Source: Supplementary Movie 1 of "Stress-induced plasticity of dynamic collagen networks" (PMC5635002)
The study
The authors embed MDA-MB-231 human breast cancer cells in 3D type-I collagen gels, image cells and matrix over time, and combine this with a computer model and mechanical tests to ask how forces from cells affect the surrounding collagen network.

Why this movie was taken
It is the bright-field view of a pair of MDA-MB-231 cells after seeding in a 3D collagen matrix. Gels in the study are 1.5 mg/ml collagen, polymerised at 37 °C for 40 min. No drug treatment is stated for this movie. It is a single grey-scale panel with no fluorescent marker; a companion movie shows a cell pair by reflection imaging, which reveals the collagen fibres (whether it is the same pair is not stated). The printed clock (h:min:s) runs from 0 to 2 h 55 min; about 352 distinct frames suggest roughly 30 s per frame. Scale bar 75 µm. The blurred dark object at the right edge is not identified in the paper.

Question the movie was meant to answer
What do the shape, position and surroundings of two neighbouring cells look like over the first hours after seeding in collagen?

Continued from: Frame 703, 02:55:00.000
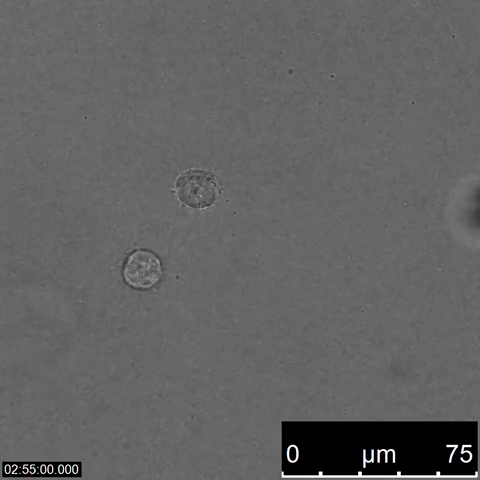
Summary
Two rounded MDA-MB-231 cells repeatedly probe the collagen without spreading or crawling away, yet they pull on it. Actin growth probably drives the short, ragged protrusions, and cortical tension probably withdraws those that adhere poorly. Most last only minutes. The upper cell reaches toward its neighbour at 29 min, but later probes point in many directions: a ring of spikes at 74 min, a left-flank fringe at 75 min, flank projections at 99 min and a thin left spike at 125 min. It never keeps one front. The lower cell becomes angular by 95–99 min, perhaps through brief anchorage, then loses most of its spikes and is nearly round by 144 min. Matrix pulling shows in two ways: a brief pull and recoil beside the upper cell at 13–23 min, and a streak between the cells that becomes nearly twice as distinct over three hours. In other work, MDA-MB-231 cells compact collagen around themselves over days (PMC3725897). The replay after 175 min added no new behaviour.

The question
The movie answers clearly for shape and position, but only partly for surroundings. Both cells stay compact from 0 to 175 min, with short, changing protrusions. Their centres go from about 40 to 37.5 µm apart. They come about 1.5 µm closer by 40 min, partly separate again by 50–60 min, close up by 90–100 min and then hold. Each cell contributes about 1.3 µm, so reshaping of the upper cell alone does not explain it. The gel shows no obvious dense band, but the faint streak along the line joining the cells strengthens while gel texture elsewhere does not. The companion reflection movie, whose cells match this pair in position and movement, shows a collagen strand in the same place, clearest near 95–115 min. Bright-field cannot measure the force involved.

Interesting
1. A speck beside the upper cell jumps nearly 2 µm inward between 13 and 16 min, while a frill is out on that cell, then returns by 23 min. Distant specks do not. I am fairly sure this is a local pull followed by elastic recoil; the motor is a guess. Track embedded beads in 3D, with and without blebbistatin, and image paxillin to see whether recoil follows loss of adhesion.

2. The strand between the cells outlasts every protrusion, and specks near it keep a shift of 0.5–1 µm toward the upper cell. In models, contracting cells form aligned, dense tethers between neighbours as fibres buckle (PMC11244807). I am fairly sure the strand strengthens, and unsure whether tension must be kept up. Relax the cells with cytochalasin or blebbistatin after three hours and see whether the strand stays.

3. The cells diverge: the lower one quiets while the upper one keeps probing. This could reflect different adhesion or contractility, or local collagen. I am fairly sure of the difference, although focus affects the rims, and unsure of the cause. Activate or block β1 integrin, and compare single cells with pairs to test whether a neighbour biases probing.

